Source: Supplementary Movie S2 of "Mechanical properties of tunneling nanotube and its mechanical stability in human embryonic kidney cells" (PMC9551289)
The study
The authors examine tunneling nanotubes (TNTs), thin membrane tubes containing F-actin that connect separated cells and hover above the substrate, in cultured human embryonic kidney (HEK293) cells. They use atomic force microscopy, microfluidic flow, live imaging and drugs to ask how TNTs respond to mechanical force and which components matter.

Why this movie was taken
It belongs to the part on axial load, the force along a TNT that comes from the movement of the two cells it connects. It is a single-panel, greyscale transmitted-light (bright-field) time-lapse of live cells, with no fluorescent marker; no drug or flow is stated for it. The film has 22 frames. The printed clock runs from 00:00 to 01:45, read as hours:minutes, which fits the 5 min per frame given in the methods. No scale bar is shown.

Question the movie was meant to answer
What happens to a TNT and to the two cells it connects as the cells move over time?

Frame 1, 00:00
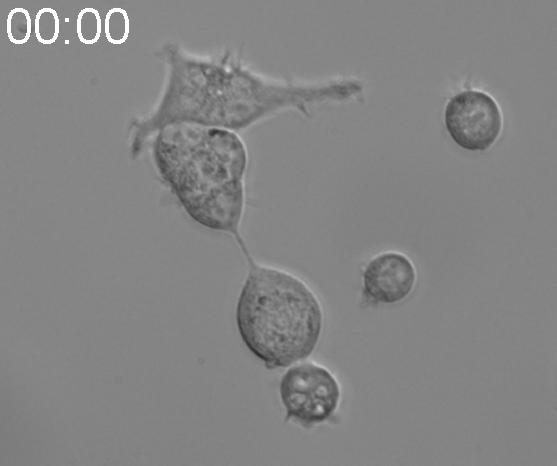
Two HEK293 cells are joined by a tunneling nanotube (TNT), a thin membrane tube that the study describes as containing F-actin and hanging above the substrate. Such tubes can form when touching cells move apart and pull out membrane, or when a filopodium-like protrusion reaches a neighbour; this one already exists, so its origin is unknown. Its length is set by its two anchor cells: as they crawl, round up or spread, actomyosin and adhesion forces load the tube along its axis. Membrane tension, the actin core and adhesion at its ends would resist that load, and the film asks whether the tube stretches, shortens or breaks.

At present the tube is probably under tension, because it runs straight and both cells taper into cones where it attaches. The upper partner, granular and notched enough that it may be two cells, is pressed against a well-spread neighbour whose long process suggests firm adhesion and traction. The lower partner is teardrop-shaped and touches a small, vacuolated round cell. The tube is short, less than one cell diameter. Bright-field cannot show its actin, its height or whether its interior is continuous, so a leftover cytokinetic bridge remains possible.

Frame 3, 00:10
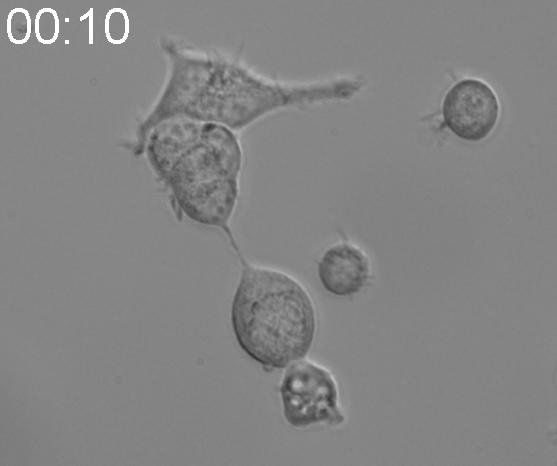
The two anchor cells are moving mostly together, with slightly more displacement at the upper end, so the TNT is beginning to take up axial strain without breaking. Its upper attachment shifts up and sideways as that partner draws closer to its spread neighbour, which holds its long process in place. The lower cell follows sideways but not fully, and the tube lengthens by roughly 10–20%, close to the limit of what I can measure. It stays straight, which fits continued tension. Membrane drawn from the tapered cell ends probably supplies the extra length, though elastic stretch is also possible.

Curved boundaries now visible inside the upper partner strengthen the view that it is a tight cluster of two or three cells. The vacuolated cell stays against the lower cell but becomes angular and pushes out a blunt protrusion on its far side, suggesting an active cortex. A free round cell moves nearly one diameter toward the lower cell while its spikes change; it is probably weakly adherent, and no new bridge is visible.

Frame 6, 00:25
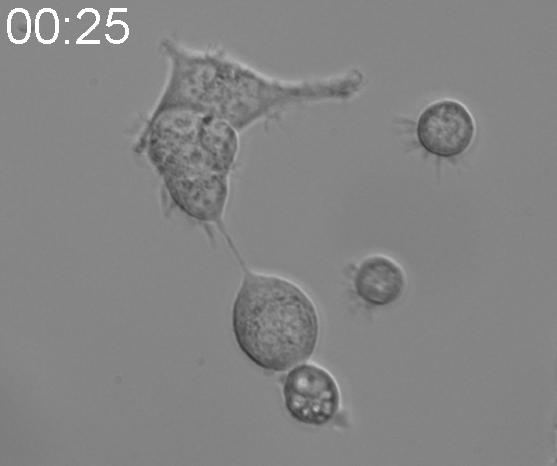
The TNT is now clearly being stretched and remains intact: its visible span grows by about a quarter, mostly after 00:15, and stays straight. The load comes from both ends. The upper cluster draws farther up against its spread neighbour, whose long process keeps its grip, while the lower cell's tip pulls back although its far side barely moves. Both tapered attachments become blunter, so cone membrane has probably passed into the tube or been pulled back into the cell bodies as they rounded. The tube also looks fainter and perhaps thinner, which fits stretching, but its width is near the bright-field limit. Fine filopodium-like spikes now flank the upper attachment without reaching the lower cell.

The vacuolated cell's body rounds up again, but its far-side protrusion persists as a pale lobe, so only the angular body shape was transient. The small free cell stays near the lower cell until 00:20, then jumps away with its spikes trailing, so its earlier approach led to no lasting contact.

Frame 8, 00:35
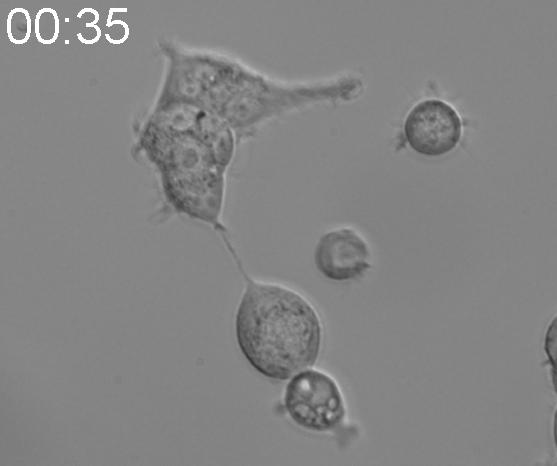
The TNT stays intact, but it now transmits the pull more than it stretches. The lower cell keeps retreating, and by 00:30 the tube is perhaps 10% longer. By 00:35 the upper attachment has followed the lower cell down, and the free span is back near its 00:25 length. The upper cell's blunt tip is now a sharp cone with a small dark thickening at the tube's base. The rest of the cluster does not come down with it: its far side keeps moving toward the spread neighbour, so the cluster lengthens by about a tenth. The upper anchor has therefore probably yielded, with membrane and perhaps cortex drawn out under tension, though active extension there is also possible. The spikes beside this attachment have mostly gone, leaving the tube as the only visible link.

The spread neighbour still holds its corner and process. Nuclei show more clearly in it and the cluster, which may mean flattening, though focus could contribute. The vacuolated cell moves with the lower cell and lengthens its far-side protrusion, so its cortex stays active. The small free cell returns toward the lower cell without touching it, its spikes changing sides, probably by rolling or drifting.

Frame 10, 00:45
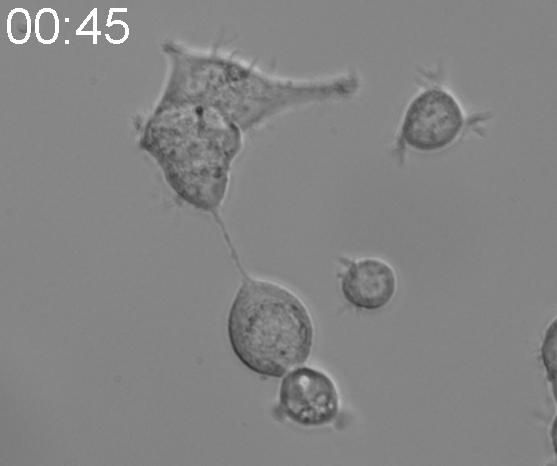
The upper anchor has stopped yielding and is pulling back, so the TNT lengthens again without breaking. Between 00:35 and 00:45 the upper cell's drawn-out tip retracts into a blunter end, and the dark thickening at the tube's base fades. The lower cell shifts sideways and also follows along the tube, by about a third of the distance the upper tip retracts, which fits a pull passing through the tube. The free span ends roughly a fifth to a third longer, partly because the drawn-out cone has become tube again. The cluster's far side moves much less than its tip, so cortical contraction near the tip probably drives this, with membrane from the cone feeding the tube. The tube now looks slightly bent, with faint swellings. These could be membrane or cargo inside it, or nearby filopodia, and the bend hints that tension is not high throughout.

The cluster looks more compact and its nuclei are obscured again, which weakens my earlier flattening reading. The spread neighbour keeps its process and grows spikes along its free edge, while the distant round cell becomes angular where spikes gather, perhaps starting to adhere. The vacuolated cell moves with the lower cell as its protrusion shrinks. The small free cell moves off again without making contact.

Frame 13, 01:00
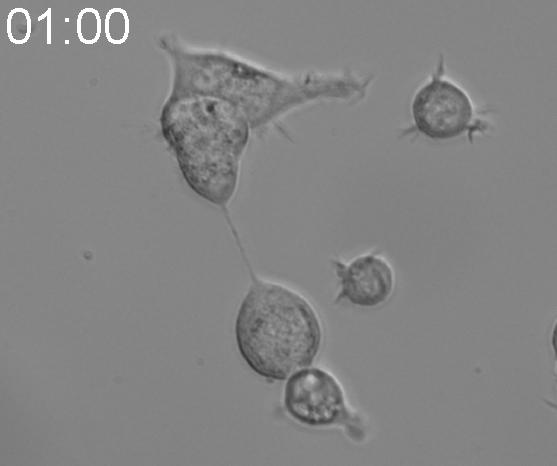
The TNT is now close to a balance of forces: both anchor cells shift sideways in the same direction, so the tube moves with them and gains only about 8%, little more than my measuring error. It is straighter than at 00:45, which suggests that any slack has been taken up. Along the tube, the upper tip advances by 00:50 and draws back by 00:55, and the lower cell moves the same way each time, then slips away by 01:00. The shared movement may mean the tube mechanically couples the cells, but independent drift could look the same.

The upper cluster lets go of its outer corner, leaving short spikes that resemble retraction fibres, and narrows along the tube's axis. Cortical contraction after loss of that side adhesion probably explains this, while its conical tip stays anchored to the tube. The spread neighbour's process frays into spikes and its far tip advances slightly, so this grip is being remodelled.

The distant round cell sharpens into a triangle by 00:50 but rounds up again by 01:00, weakening my suggestion that it was settling. The vacuolated cell regrows its far-side protrusion, now with a swollen tip. The small free cell still makes no bridge.

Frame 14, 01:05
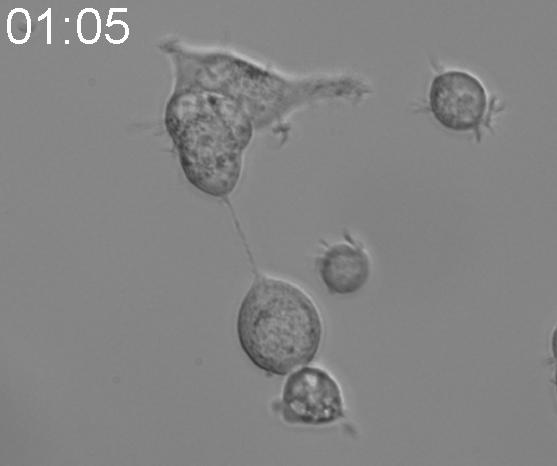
The TNT now seems to pass the upper cluster's movement on to the lower cell. The cluster's far side and its tip shift toward the spread neighbour by nearly the same amount, so it moves largely as a unit while its conical end becomes blunter. The lower cell's body moves in the same direction, more sideways than along the tube, and by less than the upper tip in both respects. The tube stays intact and nearly straight, gaining only about 4%, within my error. The spread neighbour's rear corner does not make the same upward shift, so drift of the whole field is unlikely, and this supports mechanical coupling more than the movement up to 01:00 did. Independent crawling of the lower cell remains possible. The cluster is probably drawn by its adhesion to the neighbour, with some cortical contraction at its tip, and the lower cell's weak adhesion lets it yield before the tube does.

The spread neighbour's free-edge spike becomes a short, branched, knobbed protrusion, suggesting local actin remodelling. The vacuolated cell withdraws most of its swollen protrusion, leaving a thin remnant, and bulges on another side. The small free cell again approaches the lower cell without contact, its spikes repositioned, consistent with rolling.

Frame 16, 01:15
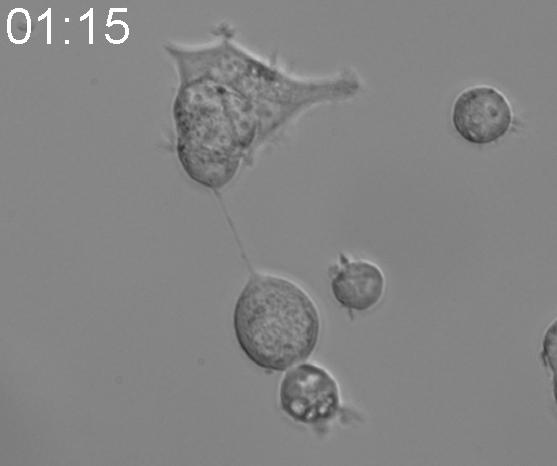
The TNT is being stretched again by the upper anchor. The whole cluster moves farther toward its spread neighbour and carries the tube's attachment with it; its far side advances more than its tip, so this is not only local retraction of the tip. The lower cell follows only partway, by well under half the distance, so the straight, intact tube gains about 10%, already lengthening by 01:10. The lower cell shifts toward the pull in both steps. Fixed background specks and the distant round cell do not move that way, so drift of the field is not the cause; this supports the coupling I proposed at 01:05.

The spread neighbour is probably strengthening its grip beside the cluster. Its free edge advances into the gap between cluster and process, probably by actin-driven spreading, and the knobbed protrusion there disappears. On its opposite edge a spike at 01:10 becomes a pointed corner with a knobbed tip, while its long process shortens and blunts. The cluster's side cleft smooths out as it presses closer to this neighbour.

The vacuolated cell loses its side bulge but keeps a frayed protrusion. The small free cell retreats without making a bridge, and the distant cell loses most of its spikes.

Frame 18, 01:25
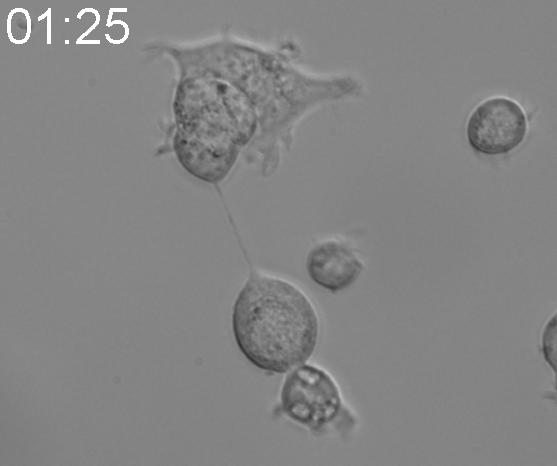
The TNT carries a back-and-forth movement between its two cells and ends near its starting length. By 01:20 the cluster's tip shifts toward the lower cell and sideways, and the lower cell moves away and to the same side; by 01:25 the tip pulls back and the lower cell returns. The lower cell reverses with the upper tip but moves less, at least in the final pull. The span shortens slightly at 01:20 and ends only about 2–3% longer, within my error, and the tube stays intact and nearly straight. This paired reversal supports mechanical coupling, although 5-min frames cannot show which cell moves first. The lower cell's cone remains, which fits continued tension.

Clefts reappear between the cluster's lobes, so the smoothing at 01:15 was temporary; each cell is probably rounding by cortical contraction. The spread neighbour pushes blunt, ruffle-like lobes into the gap beside the cluster, and its outer corner extends thin fibres, probably through actin-driven remodelling of its grip.

The small free cell comes close to the lower cell at 01:20 and stays nearby, but no lasting bridge is visible. The vacuolated cell now protrudes on two sides, showing no stable direction.

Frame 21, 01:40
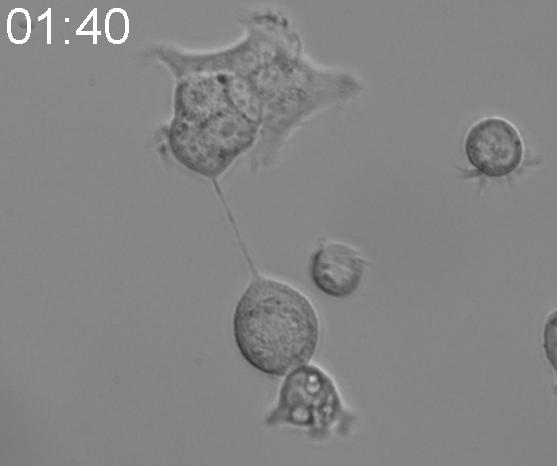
The TNT is stretched again without breaking, gaining about 10%, mostly between 01:30 and 01:35, and then holds its new length. Its attachments separate from both ends: the upper one draws slightly toward the cluster, while the lower cell shifts slightly away. The lower cell therefore does not simply follow its partner; any coupling is partial, and the lower cell's own movement adds load. The upper tip sharpens into a cone, which fits renewed tension. A faint swelling persists about two-fifths of the way along the tube from the cluster, too small to identify; it has kept this relative position as the tube lengthened, with no sign of steady travel toward either cell.

Three lobes with distinct boundaries now appear in the upper cluster, strengthening the view that it is about three cells. The spread neighbour puts out spikes on its side facing away from the TNT at 01:30, then a broad protrusion with a ruffled edge, while its lobes beside the cluster withdraw. Actin-driven protrusion has probably shifted there, and traction from it could add to the upward pull.

The vacuolated cell broadens into a dome between two lateral protrusions, perhaps gaining adhesion. The distant round cell moves toward the side where its spikes gather. The small free cell still forms no visible bridge.

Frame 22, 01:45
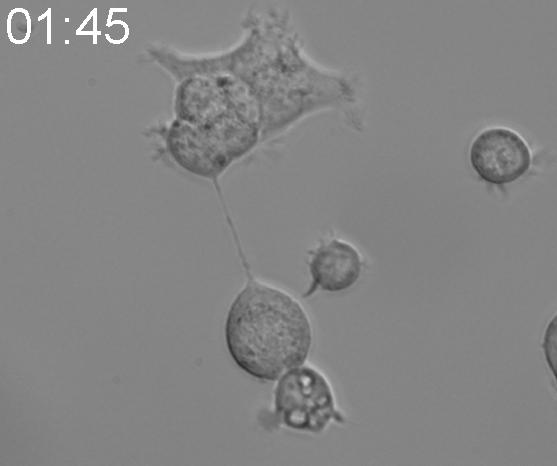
The TNT reaches the end of the film intact, now swinging about its upper anchor more than stretching. The lower cell shifts mostly sideways and slightly away, while the upper attachment stays almost fixed; the span changes by only about 2%, within my error. The tube stays straight and the lower cell keeps its small cone, which fits continued tension. The tube is now about two and a half times its starting length, so it has probably drawn membrane from its anchor cells; the film does not reveal its breaking limit.

The vacuolated cell moves with the lower cell but narrows, reducing one protrusion to a thin spike, which weakens my suggestion that it was gaining adhesion. The spread neighbour's ruffled protrusion and process tip fray into spikes, and fine fibres remain beside the cluster, suggesting partial edge retraction. The small free cell now points a thick, tapered protrusion toward the lower cell, but it ends just short, so no second bridge has visibly formed.

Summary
A TNT joins two cells that move partly on their own and partly together, so its length depends on their motion and on how much its membrane and F-actin core yield. At 00:00 the tube is short, with a cone at each end. By 00:35 both ends have separated, and the upper anchor briefly yields into a sharp cone while the rest of its cluster keeps moving away. From 00:40 that cone is drawn back, and the upper cluster, probably about three cells, continues to move as a unit toward its spread neighbour; by 01:00 it has released its outer corner. The tube lengthens in steps, with near-pauses around 01:00 and 01:25, and stretches again by 01:35. At 01:45 it is intact, nearly straight and about 2.5 times its starting length. The upper attachment contributed most of this; the lower cell moved away only modestly. Because the cluster's far side and its tip travel about the same distance over the film, bodily movement of the cluster explains most of the pull, with tip contraction clearest around 00:40–00:45. Adhesion to the neighbour and that cell's traction probably drive the movement, while membrane from the anchor cells probably fed the tube.

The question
As the cells move apart, the TNT lengthens and swings without breaking, while both cells stay attached and the lower cell keeps a small cone. Comparing 00:00, 00:35, 01:00, 01:25 and 01:45 shows this clearly. The connected cells also move in step: along the tube, the lower cell tends to shift the same way as the upper attachment, by about 40% of the distance (frame-to-frame correlation about 0.75). The distant round cell and the neighbour's rear corner show no such relation. This supports partial mechanical coupling through the tube. It does not prove towing, because the frames cannot show which cell moves first and the lower cell's net movement is away from the cluster. Force, actin, membrane supply and breaking limit are not measured, and this is a single tube.

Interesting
First, the spread neighbour changes from one long process to several protrusions, including a broad one facing away from the TNT by 01:45, as the cluster moves up against it. A cell not joined directly by the tube may help load it. Confidence is moderate for the association, low for cause. Traction-force microscopy, or laser-cutting its adhesions, would test this. Cutting the TNT and asking whether the two cells stop moving in step would test the coupling.

Second, the tube more than doubles in length, which suggests that it recruits membrane rather than only stretching elastically. In neutrophil tethers, elongation combines membrane flow from the cell with elastic stretch of cytoskeleton (PMC8230032). The tube also becomes fainter, so thinning may contribute, though focus could too. Confidence is moderate. A membrane dye with photobleached marks, plus an F-actin reporter, could show where material enters; recoil after cutting would reveal tension.

Third, a small swelling stays about two-fifths of the way along the tube from the cluster between 00:35 and 01:45, although the tube lengthens by more than half. If it is one structure throughout, it is not being carried steadily to either cell, and both sides of the tube lengthen in proportion, through supply from both ends or distributed stretch. A separate dark thickening marked the tube's base at 00:35. These could be cargo, membrane reservoirs or nearby filopodia. Confidence is moderate for the position, low for identity. Faster imaging with organelle and membrane markers would distinguish them.

